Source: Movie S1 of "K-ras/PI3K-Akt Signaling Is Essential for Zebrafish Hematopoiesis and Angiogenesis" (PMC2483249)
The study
The authors block production of the small GTPase K-ras in zebrafish embryos by injecting antisense morpholinos at the 1- to 4-cell stage, and examine blood formation, circulation and blood vessels. They also test which pathways downstream of K-ras are involved.

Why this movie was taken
It is the wild-type reference for live observation of the heart, to be compared with a matching movie of a morpholino-injected embryo. It shows one wild-type live embryo at 2 days post fertilization, in a single colour view of the heart region. It appears to be transmitted light; no fluorescent marker or stain is mentioned for this movie, so colours and dark areas are not reporter signals. There are no printed labels, clock or scale bar. Frame interval, magnification and orientation are not given. The file has 423 frames at 640 by 480 pixels, of which about 282 are distinct, so some frames are repeats.

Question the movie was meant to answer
In a wild-type embryo at this stage, how does the heart move, and what can be seen of blood cells inside it?

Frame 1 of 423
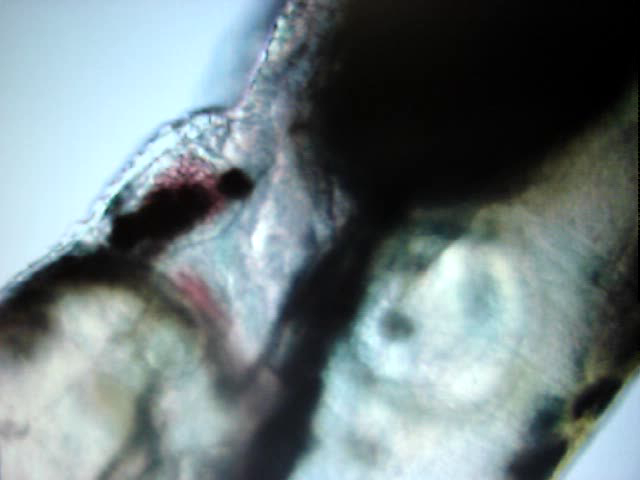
The two-day heart is a small muscular tube in the pericardial cavity between head and yolk, lying here below the pigmented eye, with the ear vesicle and its otolith behind. In zebrafish generally, venous blood crosses the yolk into the sinus venosus, where pacemaker cells start each beat. The contraction then spreads through the atrium and across the atrioventricular canal to the ventricle, which ejects blood toward the gill arches. Myocardium supplies the force and endocardium lines the lumen; true valve leaflets are still immature. The passengers are mainly primitive erythrocytes, made earlier in the intermediate cell mass and now rich in haemoglobin.

This wild-type embryo sets the reference for K-ras knockdown: does the heart pump, and does it contain blood cells? Without a stain, haemoglobin's own absorption makes blood visible. A tinted pool in the pericardial region is probably blood in a heart chamber, and a tinted strip along the yolk margin is probably blood in the inflow path, so erythroid cells have apparently matured and reached the heart. The very dark mass beside the pool is more likely melanophore pigment than blood, though it may hide part of a chamber. One still cannot show beat, phase or flow direction.

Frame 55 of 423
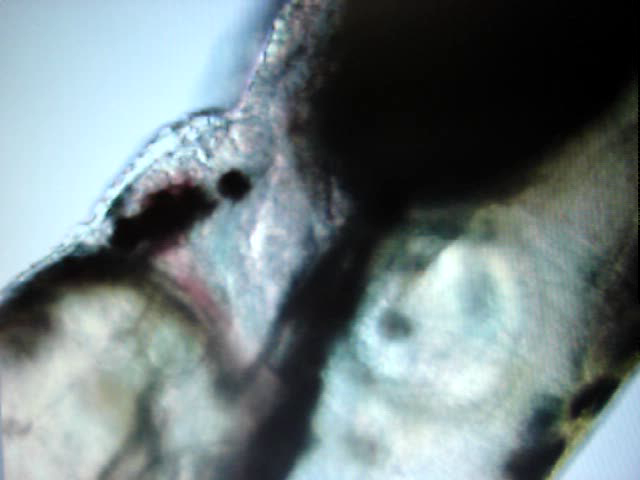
The heart is beating and moving blood, with its two ends filling in alternation. The pool of haemoglobin-rich erythrocytes that bulged beside the pigment empties three times and refills twice, roughly once every 20 frames, and a thin rim is now returning. Meanwhile, the blood along the yolk margin reaches up to the pigment mass, where there was a clear gap at the start; each time the pool was fullest, that yolk-side blood had retracted. This reciprocal pattern fits an atrium filling from the yolk side while the ventricle contracts, then emptying into it as it relaxes.

At each emptying, a blush appeared headward of the pool and then faded, probably blood ejected into the outflow tract. That makes the pool most likely ventricular and the yolk-side blood atrial or sinus venosus, although the pigment hides the junction. The dark mass and round spot stayed put while blood shifted around them, supporting melanophores rather than clotted blood. The heart rate in real time cannot be read without a known frame interval, and the heart picture itself renews only every five or six frames, so quick steps and short pauses are not reliable.

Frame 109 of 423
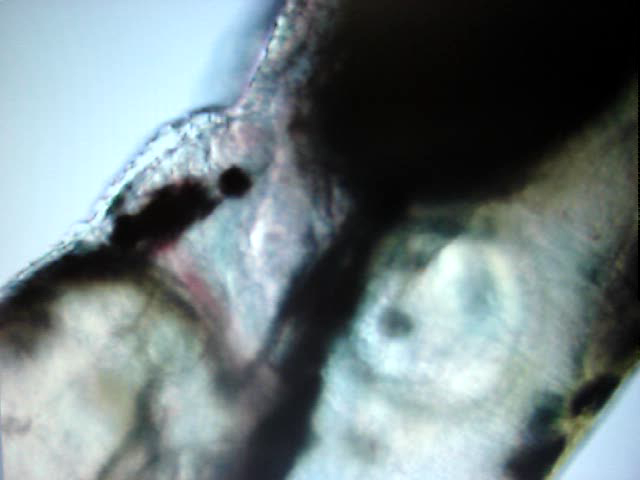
The heart keeps up the same cycle, completing three more fillings and three contractions, each of which expels most of the visible blood. The pool beside the pigment swelled to the round spot three times and is now almost gone. After each filling a blush appeared headward of the round spot, strongest in the first beat and faint now. Its return with every emptying strengthens the reading that the ventricle ejects into the outflow tract, probably the future bulbus arteriosus.

On the yolk side, blood again reaches the pigment while the ventricle is empty, and it pulled back when the ventricle was fullest. Between these states, a small patch of blood under the pigment was separated from the strip by a pale gap, perhaps atrial blood being squeezed forward. The strip paled at times but never quite emptied, so venous return keeps supplying erythrocytes. They move as a packed, haemoglobin-tinted mass in which single cells cannot be resolved.

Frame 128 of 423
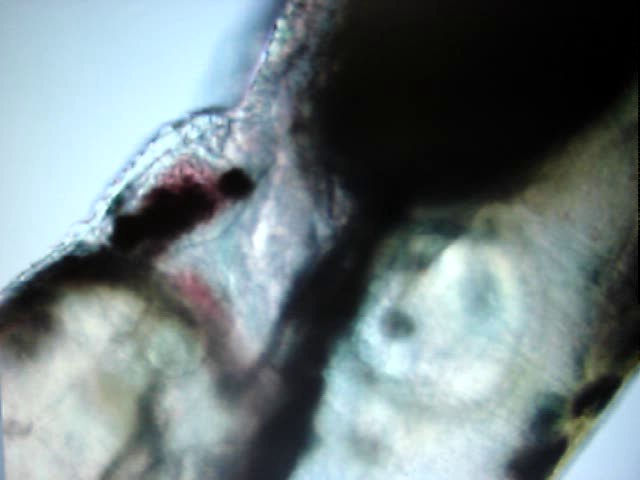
The heart goes through one filling phase of the probable ventricle, and the order of events shows the atrium supplying it. At the start the ventricle is nearly empty, the outflow blush is visible, and blood runs from the yolk up to the pigment. The pool then begins to return as the blush fades. Meanwhile the blood under the pigment separates from the yolk-side strip, then disappears as the pool reaches its fullest and spreads to the round pigment spot. This strengthens the earlier guess that a contracting atrium squeezes this patch forward.

The strip now ends in a broader, denser, blunt front, probably because returning erythrocytes are held up at the inlet of the contracted atrium. A thin curved line has appeared beneath the pigment, beyond the blood. It may be the outer heart wall, with myocardium and cardiac jelly filling the clear gap. The full pool looks speckled, suggesting clustered erythrocytes, but individual cells cannot be followed.

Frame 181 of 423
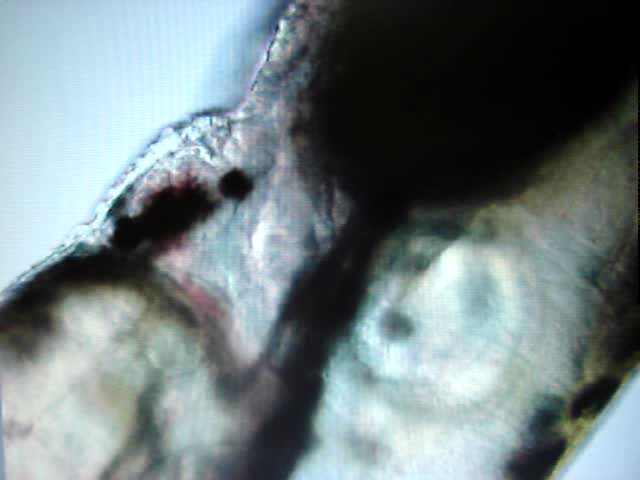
The heart completes at least two more fill-and-empty cycles, and the wild-type beat stays coordinated. The probable ventricle goes from full to nearly empty, refills, empties, fills again to the round pigment spot, and empties once more. In one contraction the pool is still draining while the blush headward of it is already strong. Blood in both places at once is the best evidence so far that the ventricle ejects into the outflow tract.

Now the ventricle is partly refilled and the blush has gone. The blood patch under the pigment is again cut off from the yolk-side strip by a pale gap, which fits an atrium squeezing its blood forward, away from the inlet.

The thin curved line beneath the pigment returns at the next full state and is lost when the ventricle empties. It is therefore probably a heart wall pushed out by filling, though whether it is ventricular or atrial is unclear. Erythrocytes remain plentiful, with no visible loss from beat to beat.

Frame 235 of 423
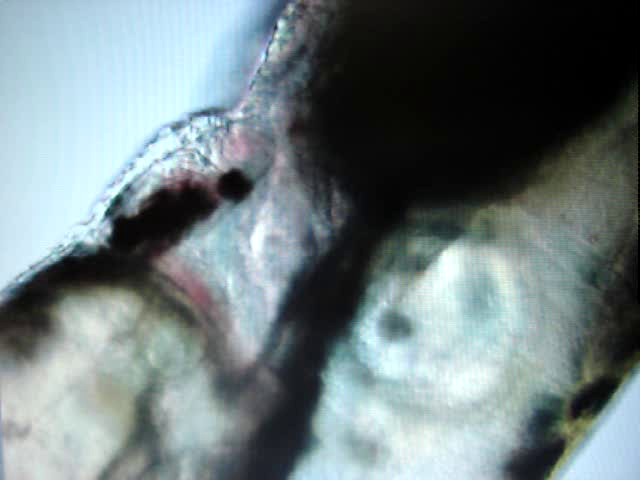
The ventricle is ejecting again, and its remaining blood now shows the route out. Erythrocytes have cleared from the yolkward end of the pool but still form a band along the pigment to the round spot, with a strong outflow blush just beyond. The ventricle is therefore probably squeezed from its inlet end toward its outlet, as expected when contraction spreads along the chamber, and the round melanophore probably lies over the ventricle–outflow junction.

Meanwhile the yolk-side blood again runs up to the pigment, so the atrium is probably refilling while the ventricle contracts. Earlier in the interval the ventricle filled to the round spot three times and emptied with a blush after the first two; the present ejection follows the third. In each refilling the rim of blood came back while the patch under the pigment was still full, and the patch had gone by the time the pool reached the spot. The half-filled states without a blush are therefore refilling rather than ejection. Repeated filling to a similar extent indicates steady venous return and a sustained, coordinated beat.

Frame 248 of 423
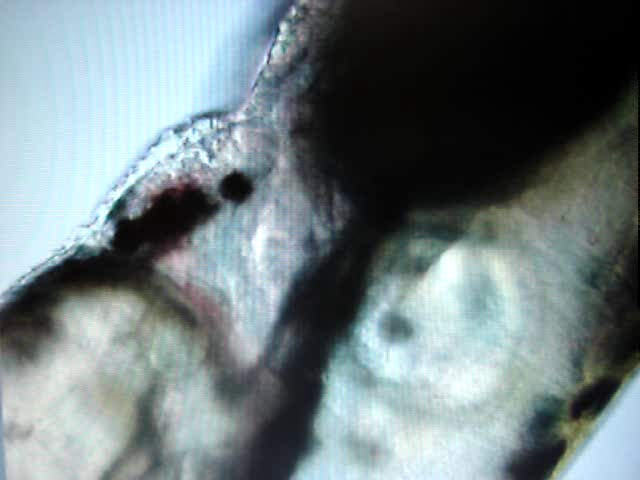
The ventricle finishes ejecting, relaxes and starts to refill, so the half-filled state without an outflow blush now has a clear place in the cycle. The last band of erythrocytes between the pigment and round spot clears first, then the blush fades to a trace as the ejected blood probably moves on toward the arch arteries. A rim of blood next returns along the middle of the pigment, without reaching the round spot. This supports the earlier reading of that state as refilling.

Before the rim returns, the blood beneath the pigment becomes more obvious, consistent with an atrium filled during ventricular contraction. It remains as the ventricle begins to fill, while the yolk-side strip becomes paler and more diffuse. The atrium therefore has not emptied. In other zebrafish embryos at this age, filling has an early phase drawn by ventricular suction and a later one driven by atrial contraction (PMC2773122), and the rim could be that early phase. The start of atrial contraction could look the same here, because the pigment hides the junction. Only three distinct heart pictures cover these events, so the speeds of ejection and refilling cannot be compared.

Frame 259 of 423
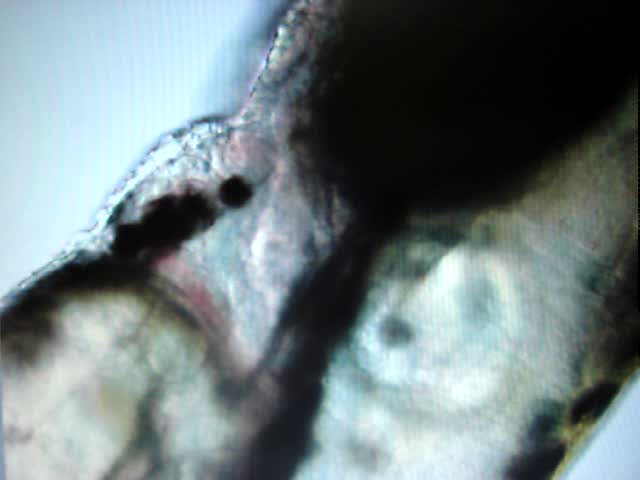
The atrium now completes the filling it had only begun, then the ventricle ejects. The blood patch beneath the pigment disappears as the thin rim swells into a full pool reaching the round spot, so atrial contraction probably supplies much of this later filling. The yolk-side blood meanwhile stops short at a dense, blunt front.

The ventricle then loses nearly all its visible blood as the outflow blush appears. Blood reappears under the pigment as the ventricle empties, and the yolk-side strip again reaches it, as expected if the relaxing atrium refills. The full state and the emptied state are each a single heart picture shown over several frames, so the apparent pause and sudden drop are not heart behaviour. Zebrafish do have an atrioventricular conduction delay by this age (PMC8558220), but this interval cannot show it.

The thin curved line is present only while the pool is full, when the atrium seems empty, and blood also shows between pigment and round spot. The line is therefore more likely ventricular than atrial wall.

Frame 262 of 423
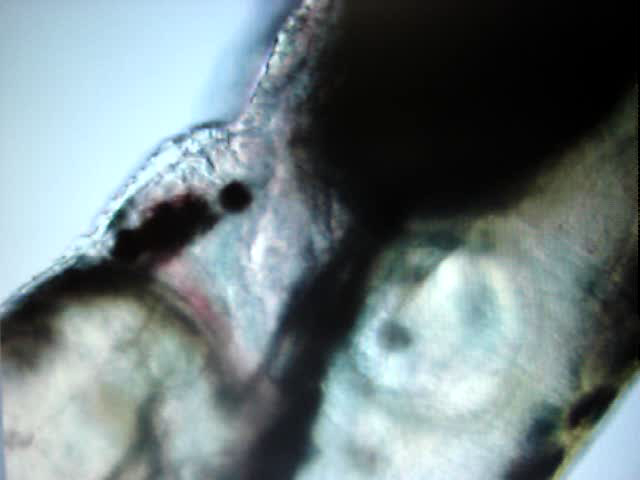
The ventricle has passed from ejection into early relaxation and is taking in blood again, repeating the order seen one beat earlier. The outflow blush fades to a trace, probably as ejected blood moves on toward the arch arteries, while a thin rim of erythrocytes thickens along the middle of the pigment.

Immature valves could let some ejected blood fall back, but the new rim does not extend to the round spot over the probable outlet. Filling from the atrial side is therefore more likely, although the pigment could hide a little backflow.

The blood beneath the pigment persists and still joins the yolk-side strip, so the atrium has not visibly emptied. This second example suggests that early filling begins before most of the atrial squeeze, probably helped by ventricular relaxation, though the onset of atrial contraction remains hidden.

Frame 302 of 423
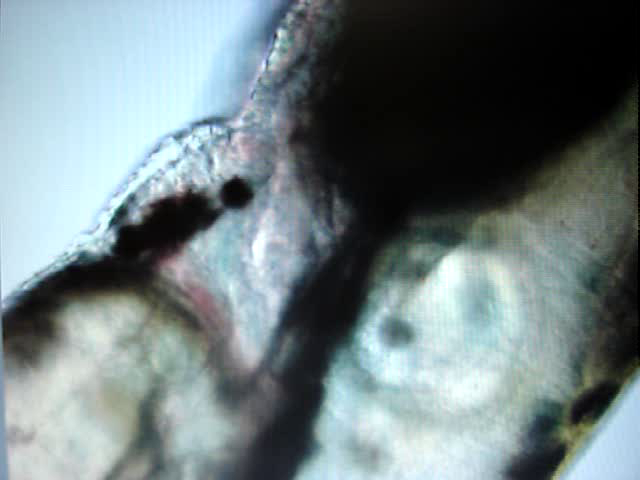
The heart completes one beat and takes a second through most of its ejection, with both chambers again emptying from inlet toward outlet. In the first beat, atrial blood beneath the pigment becomes separated from the yolk-side strip by a paler gap while the ventricular rim thickens. The atrium therefore probably contracts first at its venous end. That patch then disappears as the ventricle fills to the round spot, and ejection follows with a strong outflow blush.

In the second beat, the atrial patch has almost gone while the visible ventricle holds only a modest rim. Some erythrocytes are probably crossing the atrioventricular canal behind the pigment, so rim size alone does not give the phase.

Blood later clears from the ventricle's yolkward end while a band near the round spot and the blush remain, a second sign of inlet-to-outlet contraction. The ventricle is now nearly empty, the blush is fading, and yolk-side blood again reaches the pigment as the atrium refills.

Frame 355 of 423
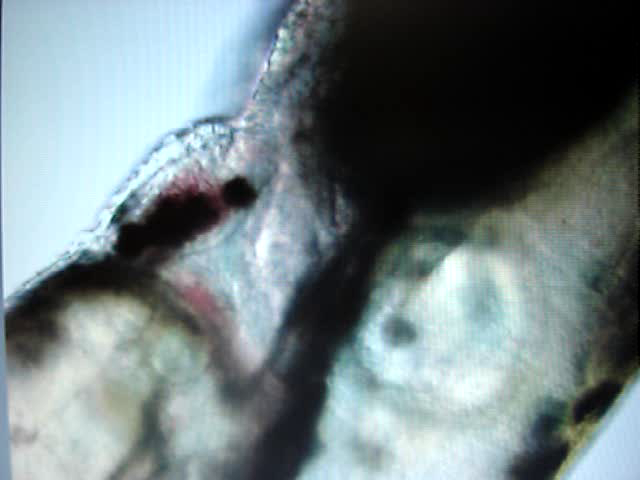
The heart runs through two further contractions and ends with the ventricle full again, its third filling in this interval. Each filling carries erythrocytes to the round spot and into the gap between it and the larger pigment mass. Each time, the blood beneath the pigment has gone and the yolk-side blood stops at a dense, blunt front. The atrium has therefore probably delivered its load, with returning cells held up at its inlet.

Both contractions are caught partway, with a strong outflow blush and blood already coming back beneath the pigment. In the first, a clear band remains near the outlet; in the second, only a thinner trace remains there. After each, a speckled rim returns while the blush fades and the atrial patch stays full.

The thin curved line accompanies the full states, supporting a stretched ventricular wall. The three fillings begin 24 and 21 frames apart, the same spacing within the five or six frames between heart pictures. Similar filling at steady intervals suggests a stable rhythm and ample venous return, the baseline for the K-ras morphant.

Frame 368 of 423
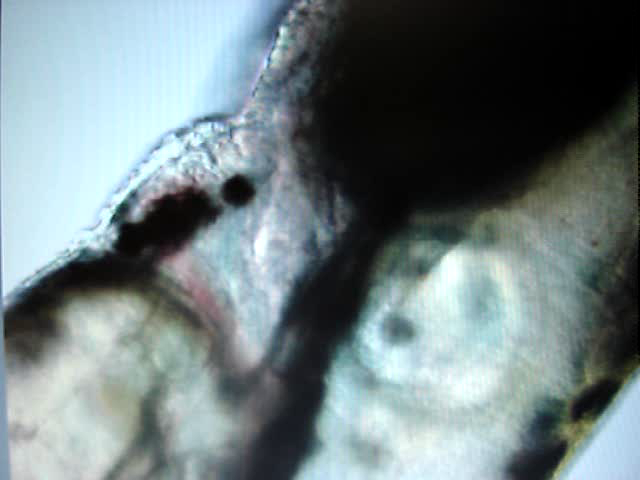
The heart runs from a full ventricle through ejection into early refilling. At first the pool reaches the round spot, the blood beneath the pigment is absent and the yolk-side blood stops at its front. In the next clear heart picture the ventricle is nearly empty, the outflow blush is strong, and yolk-side blood forms a continuous path to the pigment. The atrium has therefore refilled during the same short span in which the ventricle emptied. Which moved first cannot be read, because the brief intermediate look between these states is an overlap of the two pictures.

This pairing fits an atrium that relaxes as the ventricle contracts. In adult fish, ejection inside the closed pericardium lowers pressure around the atrium and helps draw in venous blood; something similar may operate here. Some backflow could also contribute, since reversing flow through the atrioventricular canal is common at this age (PMC2773122), and the pigment hides that junction.

The blush next fades while a ventricular rim thickens, still short of the round spot, and atrial blood persists. Early filling before atrial emptying therefore recurs as a regular feature of the beat.

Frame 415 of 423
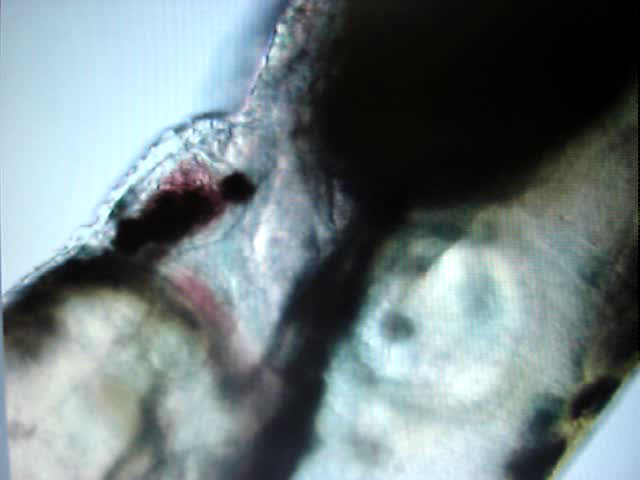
The heart makes two further ejections and ends with the ventricle full. The first is caught early: erythrocytes still reach the round spot while the outflow blush is already present, yet little blood shows beneath the pigment and the yolk-side blood still stops at a blunt front. In that beat, ventricular ejection therefore seems to begin before the atrium visibly refills, and the atrial patch is clearly back once the ventricle is nearly empty. The second is caught later, with a band left near the outlet, a very strong blush and the atrial patch partly back. Backflow through the atrioventricular canal is known at this age (PMC2773122); the first beat shows no large amount at the start of ejection, although the pigment could hide it.

After each ejection, a ventricular rim returns without a blush while atrial blood persists. The last filling ends with a speckled pool, the thin wall line and no atrial patch.

The wild-type heart still moves plentiful haemoglobin-rich blood through two alternating chambers, the baseline for the morphant. Single erythrocytes and the heart rate in real time remain unresolved.

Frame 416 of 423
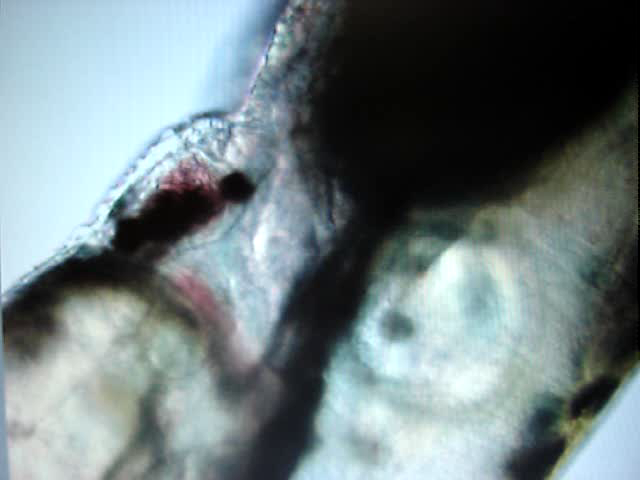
The heart shows no change over this single step and is still seen at the end of ventricular filling. The speckled pool of erythrocytes reaches the round spot, with no outflow blush, so ejection is not visible. The atrium has not visibly refilled either, as there is no blood beneath the pigment and the yolk-side blood still stops at its blunt front.

This is the same heart picture as one frame earlier, because the picture renews only every five or six frames. The stillness therefore says nothing about whether the chambers pause between atrial emptying and ventricular contraction.

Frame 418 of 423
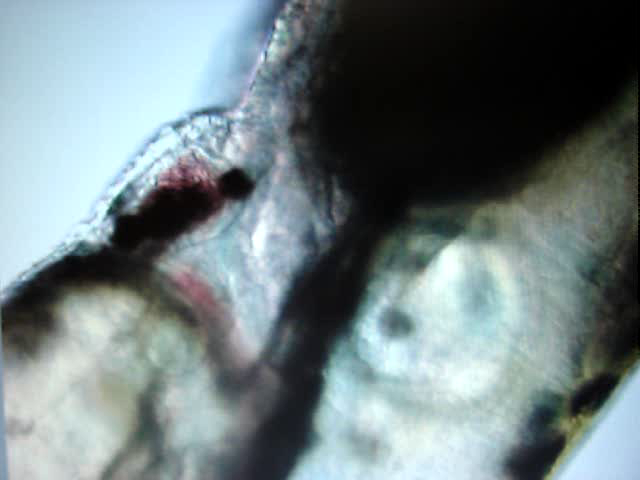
The heart is still seen at full ventricular filling, with no visible ejection. The speckled pool of erythrocytes keeps its extent up to the round spot, the thin wall line beneath the pigment persists, and no outflow blush has appeared. The atrium also shows no refilling: no blood has returned beneath the pigment, and the yolk-side blood still ends at its blunt front.

This remains the same heart picture, so it gives no evidence of a pause or of tension building before ejection. The round spot has shifted slightly, but the otolith, the yolk and the edge of the displayed image have shifted with it. The shift is therefore movement of the filming rather than a tug from the heart wall.

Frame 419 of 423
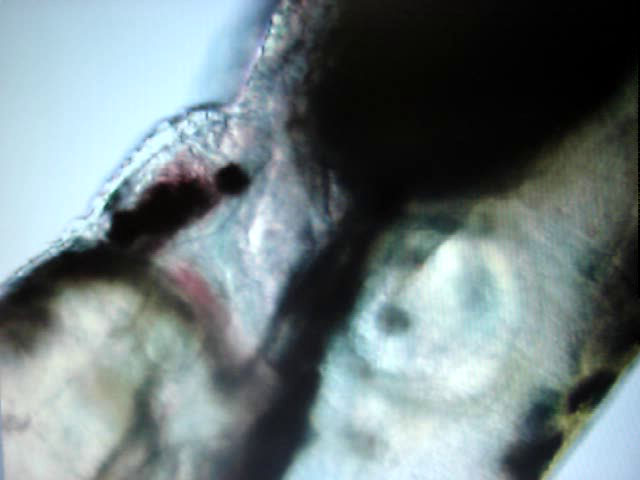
The full ventricle starts to give way to an emptied one in this frame, but as an overlap of two heart pictures rather than as a stage of the beat. The full pool of erythrocytes is still dominant, with a weaker emptied picture showing through. The pool therefore looks thinner and paler, a faint outflow blush appears headward of the round spot, the wall line weakens and a trace of tint shows beneath the pigment, all at once.

Ejection has thus begun by the newer of the two pictures, but how the ventricle started to contract cannot be seen. The overlap also cannot show whether ejection began before the atrium refilled, or whether any blood leaked backward.

The round spot, otolith and yolk moved together, and the edge of the displayed image moved with them, so this shift is again the filming and not the embryo or the heart.

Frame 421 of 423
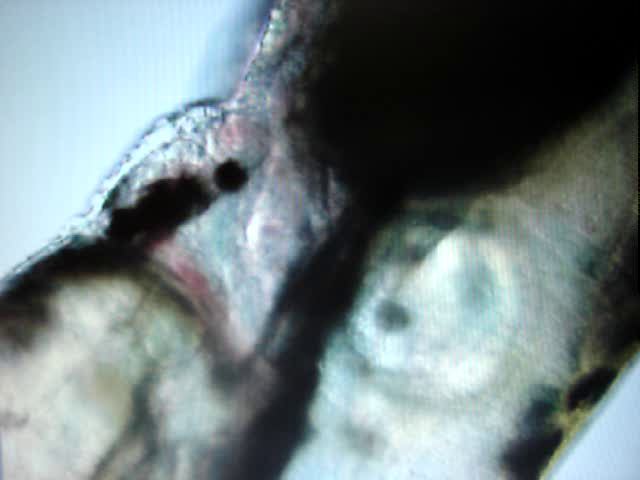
The ventricle has now ejected nearly all its visible erythrocytes, leaving only a trace at the outlet end of the pigment, and the gap before the round spot has cleared. The blush headward of that spot is strong, so the blood has probably been pushed into the outflow tract. The thin wall line has also gone, as expected once the ventricular wall is no longer stretched.

The atrium has meanwhile begun to refill. Blood is clearly back beneath the pigment, and a paler stream now links it to the yolk-side strip, whose blunt front has softened. That link fits venous inflow into a relaxing atrium. Some backflow is also possible, because reversing flow through the atrioventricular canal is normal before valve leaflets form (PMC2773122) and the pigment hides the canal.

This is the first clean heart picture after the full one, so nearly complete emptying took no more than about six frames. Beats recur about every 21 frames, so ejection occupies less than about a third of the cycle; what happened within that time was not recorded.

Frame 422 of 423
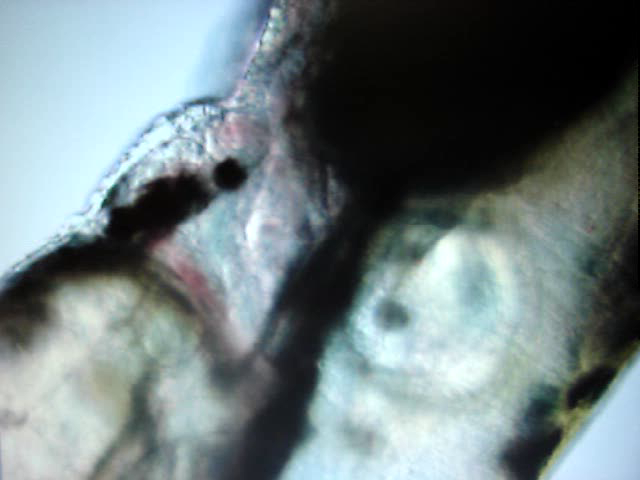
The heart is seen in the same state as one step earlier, at the end of ejection. The ventricle remains nearly empty, with only a trace of erythrocytes at the outlet end of the pigment, and the blush headward of the round spot is still strong. No ventricular rim has returned. Blood remains beneath the pigment, and the paler stream still joins it to the yolk-side strip.

This is the same heart picture, displaced a little by movement of the filming. It therefore does not tell us whether the ventricle is still contracted or already relaxing, whether the ejected blood lingers in the outflow tract, or whether the atrium is gaining more blood.

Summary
The two-day wild-type heart works as a two-chamber pump, made visible by haemoglobin in its erythrocytes. Chamber identities are inferred from the order of filling, because pigment hides the atrioventricular junction. Times are frame numbers, as the interval is unknown. The movie appears to be filmed from a display whose heart picture renews only every five or six frames, giving about four pictures per beat.

Blood from the yolk side fills the probable atrium beneath the pigment. That patch separates from the venous strip and disappears as the ventricle fills to the round pigment spot (frames 109–128, 248–253). The ventricle then empties, and blood appears headward in the probable outflow tract while the atrium refills (181–235, 302). Some ventricular filling begins before the atrium visibly empties (55, 248, 262, 368).

This cycle repeated about 20 times, once every 21 frames on average, with similar filling and no visible loss of blood. In the final beat the ventricle was full at 415–418 and nearly empty with a strong outflow blush at 421–422; frame 419 is an overlap of those two pictures. The shifts of the whole scene are movements of the filming, not of the embryo.

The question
The movie answers it partly. It clearly shows a rhythmic heart whose chambers fill and empty in alternation, moving plentiful haemoglobin-rich blood from the yolk toward the gill arches. Frames 1 and 416 show the ventricle full and the atrial patch absent; frames 302 and 422 show the ventricle nearly empty, outflow blood present and the atrium refilled. The beat is steady, as far as sampling every five or six frames can show.

Blood cells appear only as tinted, sometimes speckled masses, so their number, shape and individual paths cannot be judged. The unknown frame interval prevents a heart rate in beats per minute. The comparison with K-ras knockdown needs the matching morphant movie; this one supplies only the normal baseline.

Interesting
First, the ventricle starts refilling while blood remains in the atrium, in many beats (55, 248, 262, 368). Early filling by ventricular suction, followed by filling from atrial contraction, is described in zebrafish embryos at this age (PMC2773122) and would fit, although hidden early atrial contraction could look the same. I am fairly sure of the order and unsure of the cause. High-speed imaging of labelled myocardium and erythrocytes, with pigment suppressed, would separate them.

Second, blood clears from the ventricle's yolkward end while a band remains near the outlet, in several beats (146–150, 235, 295–298, 319), and filling also reaches the outlet end last. This suggests contraction travelling from inlet to outlet, which would favour forward flow. Confidence is moderate, since pigment or chamber tilt could mimic it. Tracking the wall in three dimensions together with calcium activation would show whether contraction follows that path.

Third, the atrium refills as the ventricle empties, and the source of that blood is unsettled. A stream links it to the yolk-side strip (421), but reversing flow through the atrioventricular canal is normal before valve leaflets form (PMC2773122) and could add to it behind the pigment. Fast imaging of single erythrocytes in the canal would tell. Any pause between atrial and ventricular contraction is also beyond this movie, because no full state lasts beyond one heart picture.

